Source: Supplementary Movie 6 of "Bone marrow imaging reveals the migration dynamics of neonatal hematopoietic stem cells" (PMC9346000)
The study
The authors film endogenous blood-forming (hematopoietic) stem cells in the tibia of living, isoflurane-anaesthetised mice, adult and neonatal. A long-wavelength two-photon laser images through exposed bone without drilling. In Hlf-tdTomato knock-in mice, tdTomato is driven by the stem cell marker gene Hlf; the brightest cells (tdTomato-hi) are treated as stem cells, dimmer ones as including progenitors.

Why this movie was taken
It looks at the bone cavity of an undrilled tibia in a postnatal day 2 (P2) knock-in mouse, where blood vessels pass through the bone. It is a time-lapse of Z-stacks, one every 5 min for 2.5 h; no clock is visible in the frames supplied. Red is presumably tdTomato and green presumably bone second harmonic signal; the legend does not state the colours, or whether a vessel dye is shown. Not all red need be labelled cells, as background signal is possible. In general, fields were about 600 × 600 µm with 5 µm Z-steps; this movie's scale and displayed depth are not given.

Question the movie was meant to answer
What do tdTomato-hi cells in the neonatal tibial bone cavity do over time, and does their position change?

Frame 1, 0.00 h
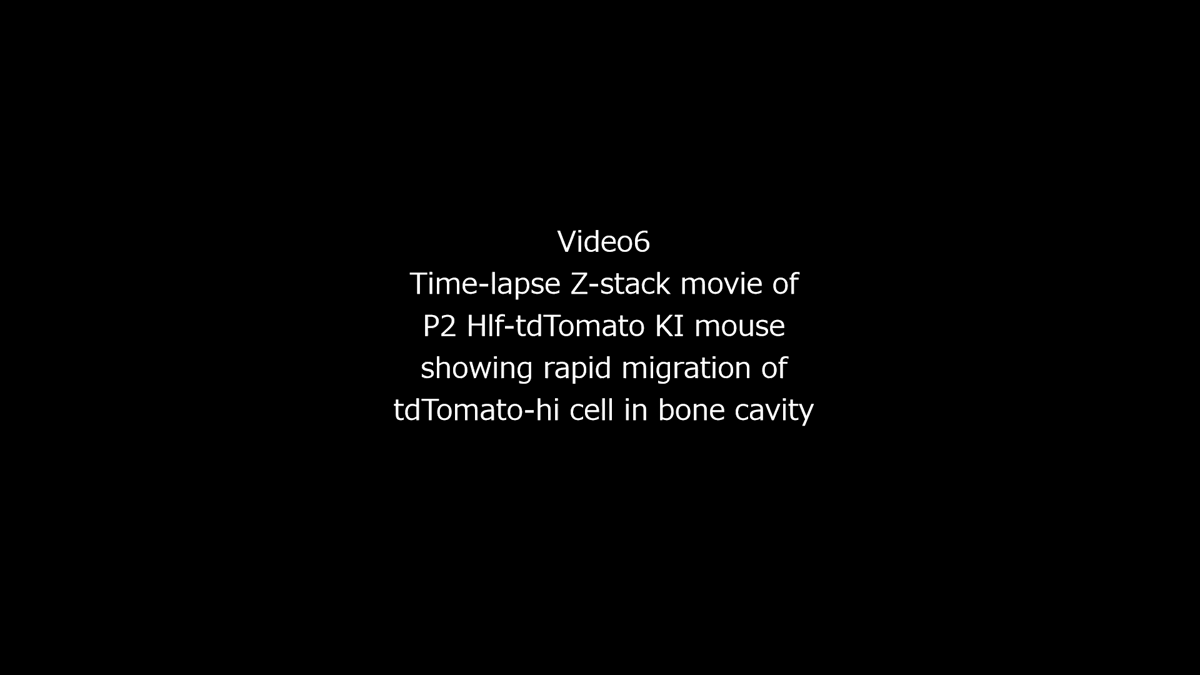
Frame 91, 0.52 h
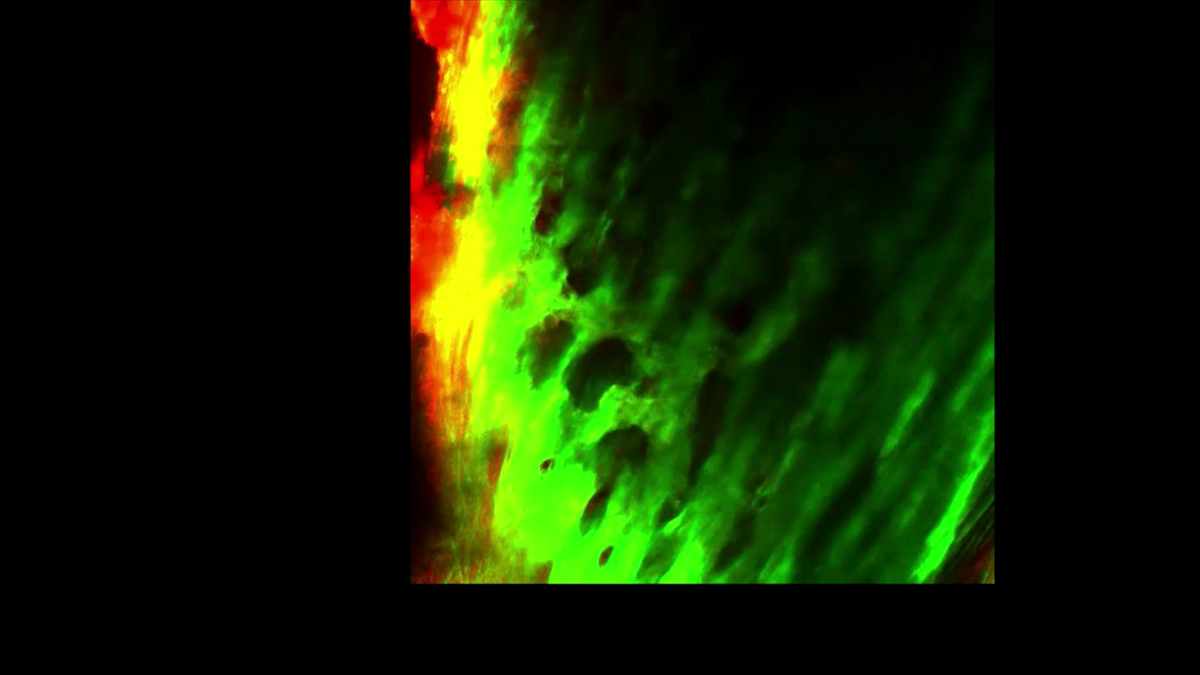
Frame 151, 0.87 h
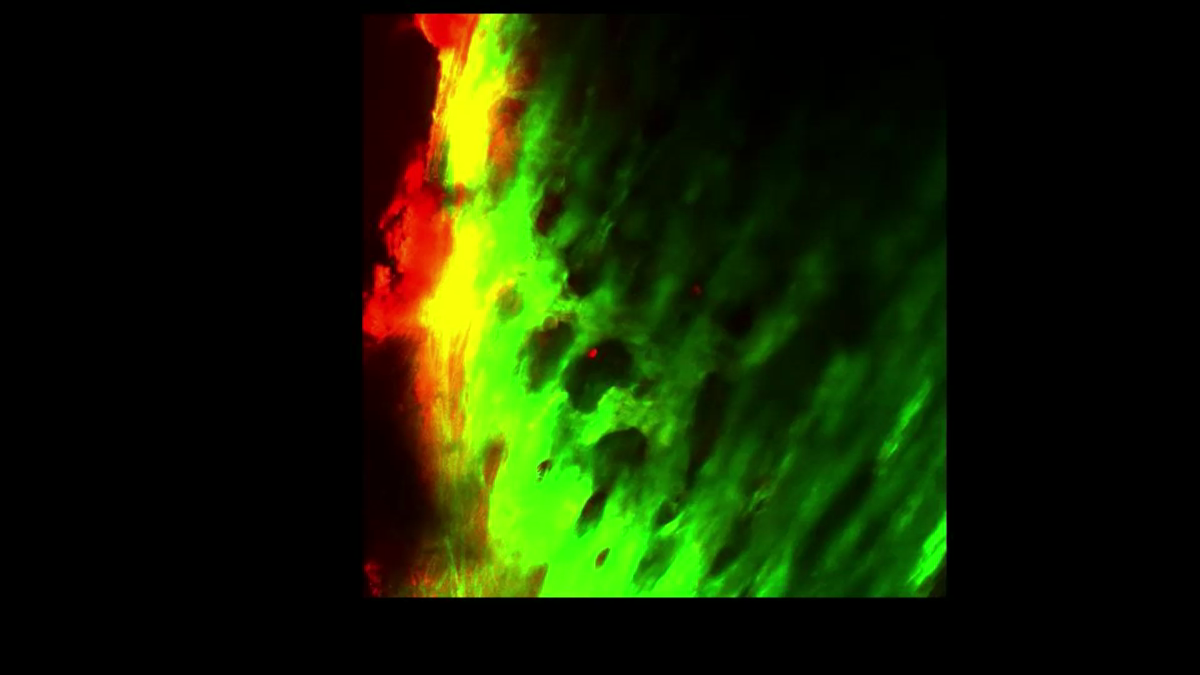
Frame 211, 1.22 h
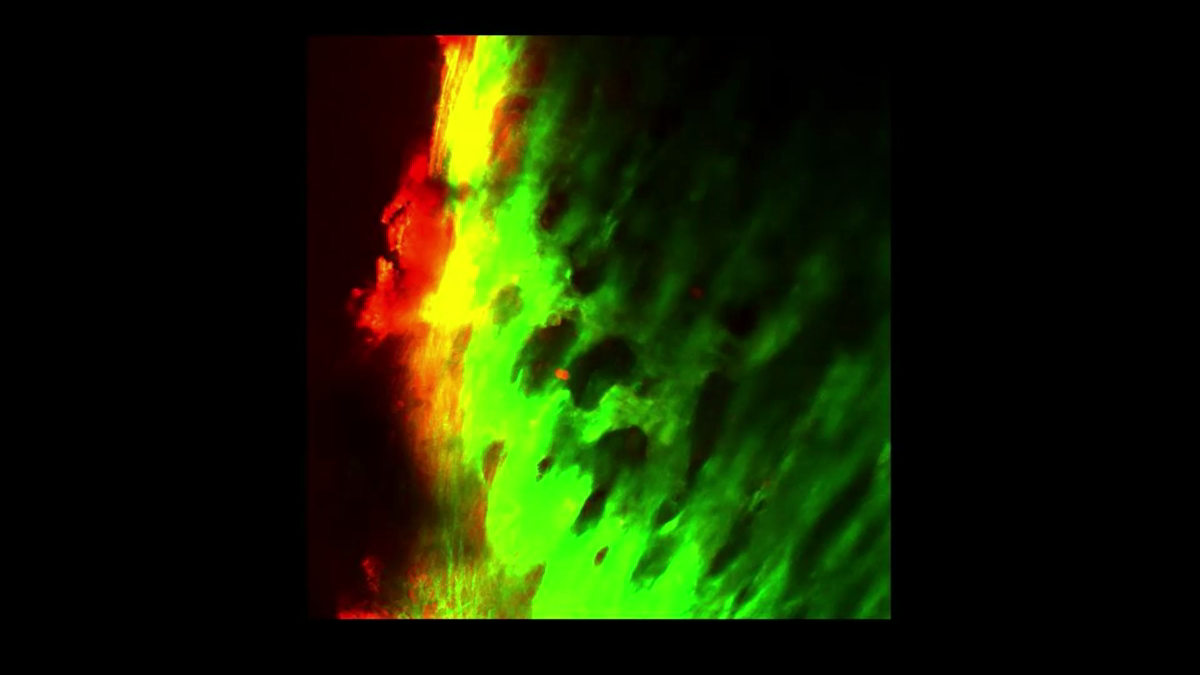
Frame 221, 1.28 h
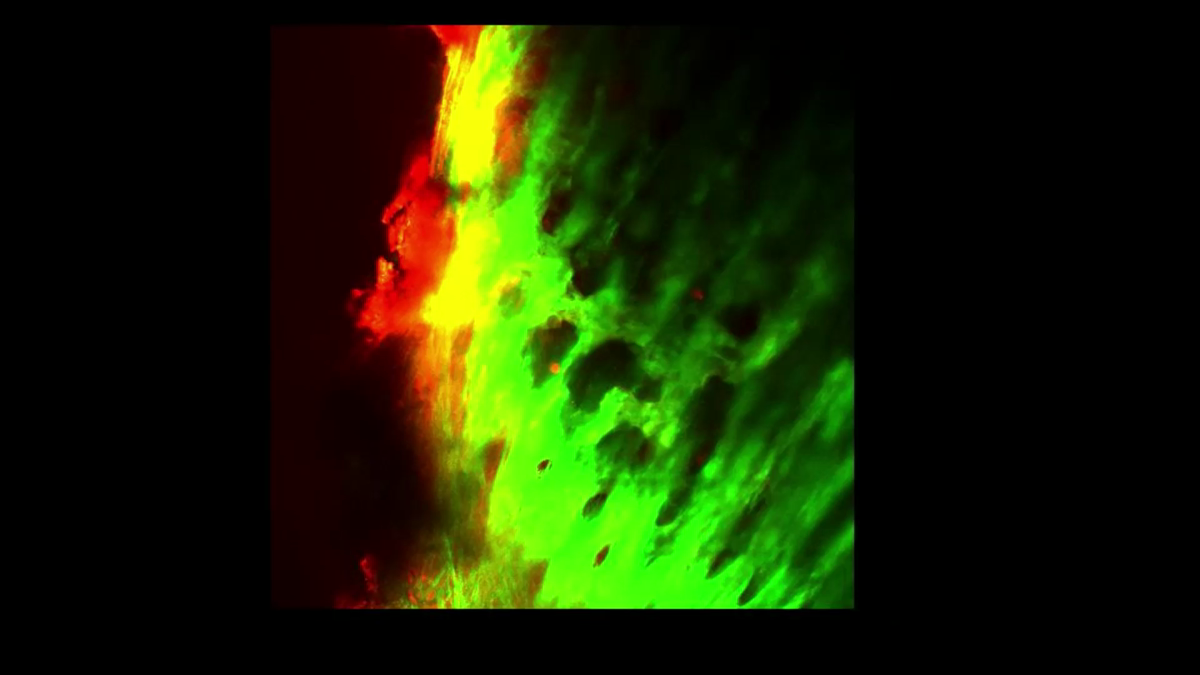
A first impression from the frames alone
The cell first appears over bone matrix, not in an open cavity. Seen: a dim, two-lobed tdTomato signal appears over collagen beside the cavity near 0.71 h, and a compact cell sits at the rim by 0.78 h. The surrounding bone changes little. Inference: the cell may have emerged from a small canal in the matrix, such as a vessel passage above or below the projected collagen. If so, the movie catches entry into the cavity, which bears on seeding of newborn bone. Direction of traffic and blood origin are not shown.

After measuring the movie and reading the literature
Stem-cell-marked cell appears beside a bone cavity
In one newborn mouse shinbone, one bright stem-cell-marked cell appears between two scans against bone matrix just outside a cavity and lies inside the cavity's outline five minutes later, but the supplied picture cannot show whether it came through a canal or passed above or below the bone.

What could not be tested comes first: individual z-planes and a vessel label at this site are not supplied, so whether the cell left a canal is open.

The first reader saw a real event, once, in one cell. The movie is 35 stacks, each held for ten frames, so the event falls at 15 and 20 min, not 0.71 and 0.78 h. In 3 of 3 earlier stacks the matrix beside the large cavity is empty of tdTomato; in the fourth a bright body is there; in the fifth a compact cell lies just inside the cavity outline. Red excess goes from 6-7 to 160, and a cell at a tenth of that would have shown. The bone pattern hardly changes (correlation 0.97-0.99), although a neighbouring red dot brightened too, so a small focus change is possible. The signal is not dim: it is as bright as the later cell and only looks orange over collagen. 'Two-lobed' is generous; the profile is a peak with a shoulder.

The cell is about 9 um outside the cavity edge, over ordinary matrix with no dark opening. When displayed depth drifted at 85-95 min no opening appeared, a weak test. Overlap with collagen is easy to produce: in Movie 4, 40 of 69 red detections with almost no green in their own plane fall on bone signal once the stack is projected. Those detections are uncurated and include repeats. The paper's orthogonal view shows this cell beneath an overhang of bone. The simplest account is that the cell moved into the imaged volume above or below the drawn bone. Its long shape may be movement during one stack, but shape against speed was not significant.

Sudden arrival occurs in 1 of 2 other time-lapses: neonatal Movie 5, at a dye-filled marrow vessel, but not adult Movie 3. A vessel route is therefore reasonable by analogy only.

The source paper already plots the event: an empty 0-min panel, an arrow at this spot at 15 min, and a track starting there, with a caption stating migration from bone surface to marrow cavity. Its depth plot is labelled from 20 min, already 10 um from the inner bone surface, and its clocks are inconsistent, so depth at arrival is unresolved.

Verdict: arrival beside the cavity and the step into its outline are confirmed; dimness is wrong; the canal, vessel and direction of traffic are untested. The remaining point is a caution: this movie and Fig. 6b alone do not show a cell passing through bone.

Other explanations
1. Emergence from a small canal or penetrating vessel in the matrix (about 20%). For: the paper's vessel-penetration model and P3 cavities in Fig. 6a. Against: no dark opening at the site at 0-15 min, nor when displayed depth drifted at 85-95 min, when green at the site was 150-202 against 29-38 in the cavity. This is a weak test: direction and size of the drift are unknown, and a narrow or oblique canal is not excluded.
2. A focus or registration change brings a still cell into view (about 6%). For: the neighbour brightens from 12 to 48, and later depth drifts do make the cell vanish and return in this movie. Against: bone correlation 0.97-0.99, and the cell then moves about 24 um.
3. Cell already in the displayed planes but hidden (about 5%). Against: the roughly 10% limit at the site; no compact object vanishes nearby, the two larger vanishing spots being by the field edges. A cell hidden in the bright left band would be missed.
4. Two different objects at 15 and 20 min (about 4%). Against: similar brightness, one at a time, one such jump in the searched field. Five-minute gaps mean identity is inferred.
SHAPE: movement between z-planes during one stack is plausible, as broken or long outlines also occur at 45-60 min, but elongation against step length was not significant (Spearman 0.51 for mean adjacent step, p = 0.09; 0.42 for the larger step, p = 0.17; n = 12). Deformation or two touching cells is not excluded.

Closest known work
PMC9346000 (source; opened) is nearest: same cell, same frame, same proposed meaning. What is left as new is only a caution: the matrix overlap is not discussed there, and overlap does not show passage through bone. PMC4577119 (opened, passages): embryonic CD45+ c-Kit+ cells move from liver to muscle around bone and then to marrow; same idea of arrival from outside, but fixed tissue and grafting. PMC10957947 (opened, passages): transcortical vessels link marrow and outer bone surface; no neonatal stem cell entry in the passages read. PMC9477881, PMC368169 (abstracts only): perinatal timing of stem cells in blood and marrow. PMC9555619 (abstract only): trans-cortical vessels of the temporal bulla as a possible myeloid route.

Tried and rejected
Repeated or spliced frames: each time point is simply held for 10 frames. In-frame drift: 0.2 px or less. Dim first signal: rejected. Dark gap at the site: none; a darker diagonal lane lies to the right, but such striping is general in this bone. Depth drift as a substitute for z-planes: site stays matrix, weak test. Shape against speed: not significant. Source of the cell elsewhere at 0-10 min: none credible. Green under the whole track: 8 of 14 positions have pre-arrival SHG above 80, but 7 of those are in or near the smaller cavity, whose own signal is high, so I do not use this as evidence.

